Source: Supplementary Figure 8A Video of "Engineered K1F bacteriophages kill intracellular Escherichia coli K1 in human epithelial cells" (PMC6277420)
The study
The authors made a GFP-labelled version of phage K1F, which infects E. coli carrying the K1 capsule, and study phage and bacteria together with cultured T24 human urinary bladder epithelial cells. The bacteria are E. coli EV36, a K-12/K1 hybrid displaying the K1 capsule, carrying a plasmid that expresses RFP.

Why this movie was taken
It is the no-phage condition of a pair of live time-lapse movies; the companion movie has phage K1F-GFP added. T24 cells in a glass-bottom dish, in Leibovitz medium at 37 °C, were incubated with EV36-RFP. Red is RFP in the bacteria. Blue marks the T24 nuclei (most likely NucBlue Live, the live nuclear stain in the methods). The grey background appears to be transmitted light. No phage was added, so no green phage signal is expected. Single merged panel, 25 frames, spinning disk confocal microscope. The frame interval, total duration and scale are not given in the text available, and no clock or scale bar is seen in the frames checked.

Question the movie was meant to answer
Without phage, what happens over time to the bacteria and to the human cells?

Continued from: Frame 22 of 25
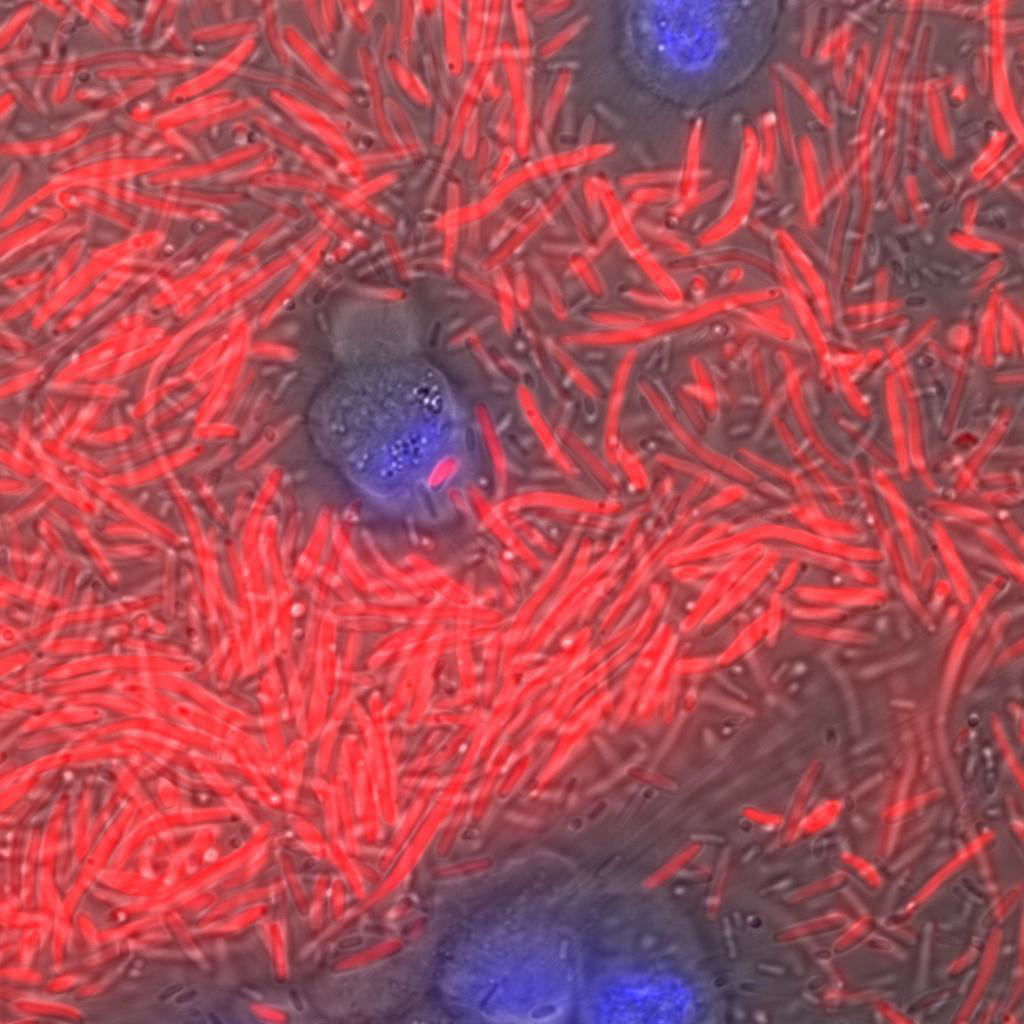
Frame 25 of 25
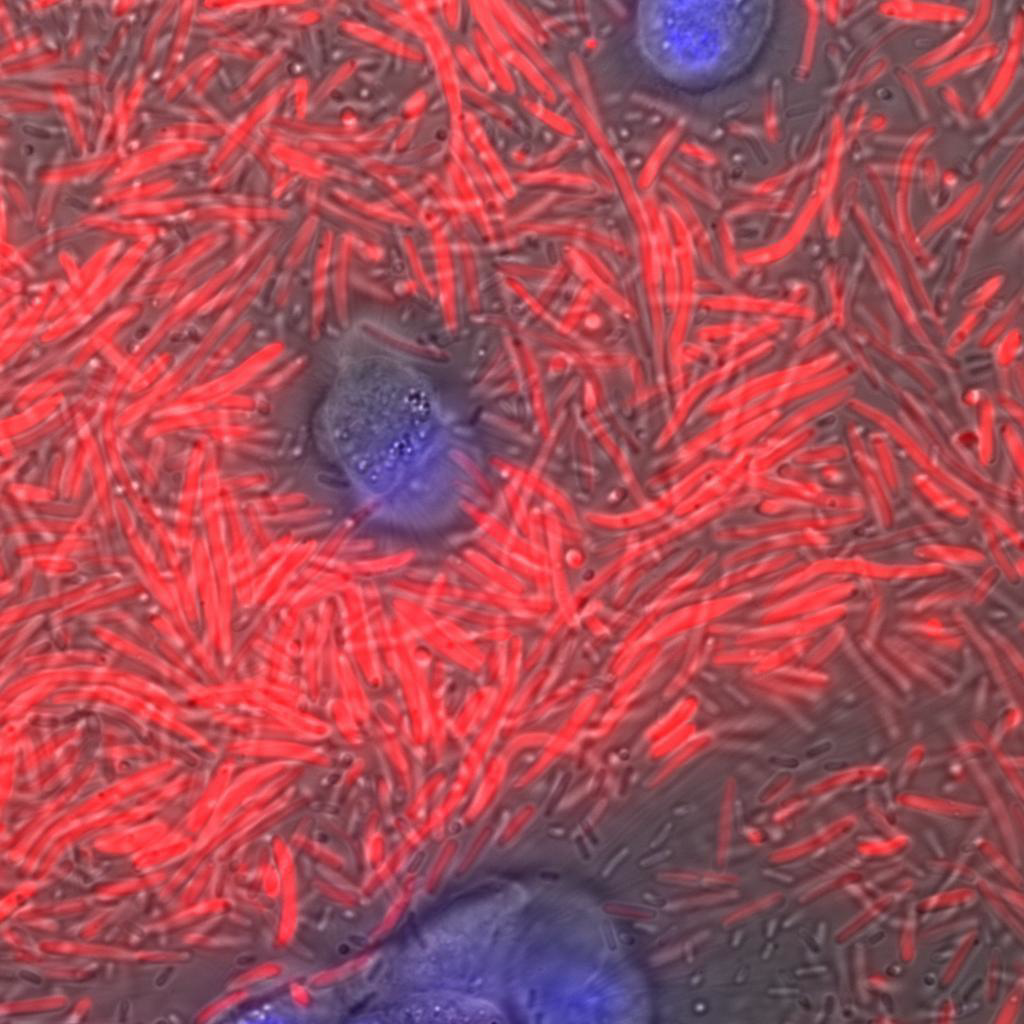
The injury now reaches all the T24 cells in view, while the bacteria stay dense. The top cell has drawn into a compact, smooth-edged body around its small nucleus. The lower pair shifts sideways and piles up into a raised mass with blurred nuclei, probably because rounding lifts them out of focus, and another stained body, probably a nucleus, comes into view beside them.

The central cell's bleb shrinks stepwise to a small cone: a rebuilt actomyosin cortex may be retracting it, as in ordinary bleb retraction (PMC4632591), or it may be deflating through leaky membrane. On the side away from the bleb, the nuclear stain now spreads as a dim, blurred dome that reaches beyond the granular cell body, whose droplets hardly move. The nucleus has probably shifted into a raised, out-of-focus part of the cell; a second bulge that carries it, or stain leaking from it, could look the same.

The short rod over that cell is gone by the next frame, weakening adhesion or trapping, though other rods touch the dome. Rods still regroup, forming a new aligned fan beside the cell, with no sign of mass lysis. RFP dips slightly, through bleaching, focus or slower synthesis. Without phage, bacterial crowding thus persists as host cells deteriorate, but without a bacteria-free control this movie cannot prove cause, or that the cells are dead.

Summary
T24 bladder cells and K1-capsulated E. coli EV36 share a closed dish where no phage limits the bacteria. The times are frame numbers because the interval is unknown. In frames 1–7 the bacteria are loosely crossed, mobile rods and filaments that steadily fill the gaps, while the spread host cells keep smooth nuclei and some shift position. One long filament lies along the central cell and slides inward with it. By frames 10–13 the rods pack more densely into aligned bundles that bend around host cell bodies, probably because crowded rods slide along one another and along obstacles.

Host injury becomes visible around frames 15–16, when the cells pull in and the nuclei start to shrink. By frame 19 the central cell has rounded up with one large bleb, and the top cell's nucleus is smaller and indented, while the lower pair slides together faster than before. By frame 25 the bleb has mostly withdrawn, the central cell's nuclear stain has spread into a blurred dome on its other side, the top cell is compact, and the pair has piled into a raised mass. The bacteria remain dense, with new rods filling ground the hosts gave up.

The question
The movie answers this partly. Without phage, the bacteria persist and become denser: open ground falls from roughly 23% of the field (frame 1) to 4% (frame 13) and 2% (frame 25). Field-wide RFP nearly doubles by frame 13, rises only about a tenth more by frame 22, then dips slightly, with no sign of mass lysis. Growth is the likeliest reason, slowing as space or nutrients run short, although rods arriving from elsewhere or settling into focus could contribute. The human cells first stay spread (frames 1–13), then retract, round up and, in one case, bleb (frames 16–25).

Their deterioration is clear, but death is not proven: NucBlue enters live cells and no nucleus visibly fragments. Nor is the cause shown, since nutrient loss, acid, bacterial products or imaging stress could all contribute without a bacteria-free control. The companion phage movie cannot settle it: it shows one T24 cell among far fewer bacteria, imaged differently, and that cell also draws in a tail. The merged view cannot establish invasion, and only a few host cells are in view.

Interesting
First, longer rods tend to be RFP-rich and many short rods are dim (in frames 1–7, rank correlation of length with RFP about 0.5–0.6). RFP production may delay division, or undivided cells may accumulate RFP, while plasmid loss could explain dim rods. I am moderately sure of the pattern, since focus also affects brightness, and unsure of its cause. Single-cell tracking with a plasmid-free strain and a chromosomal reporter would test it.

Second, neighbouring rods become more parallel as density rises (frames 7–13), and bundles form arcs around host cells (frames 13–25). Growing E. coli layers also align along their borders in other work (PMC6180060). Simple crowding may suffice; capsule or flow could contribute. The alignment is clear, its mechanism is not. Capsule-deficient and non-motile mutants, and inert obstacles in place of cells, would separate these.

Third, injury is staggered: the central cell blebs while the lower pair is still sliding, and the bleb later shrinks as the nuclear stain spreads (frames 19–25). Cells may differ in tolerance; the slide may be migration or recoil after losing adhesion, and the bleb may be retracted or leaking. I am confident of the order, less so of its meaning. A membrane-impermeant dye, a caspase reporter and live actin imaging, with a bacteria-free control, would test this.

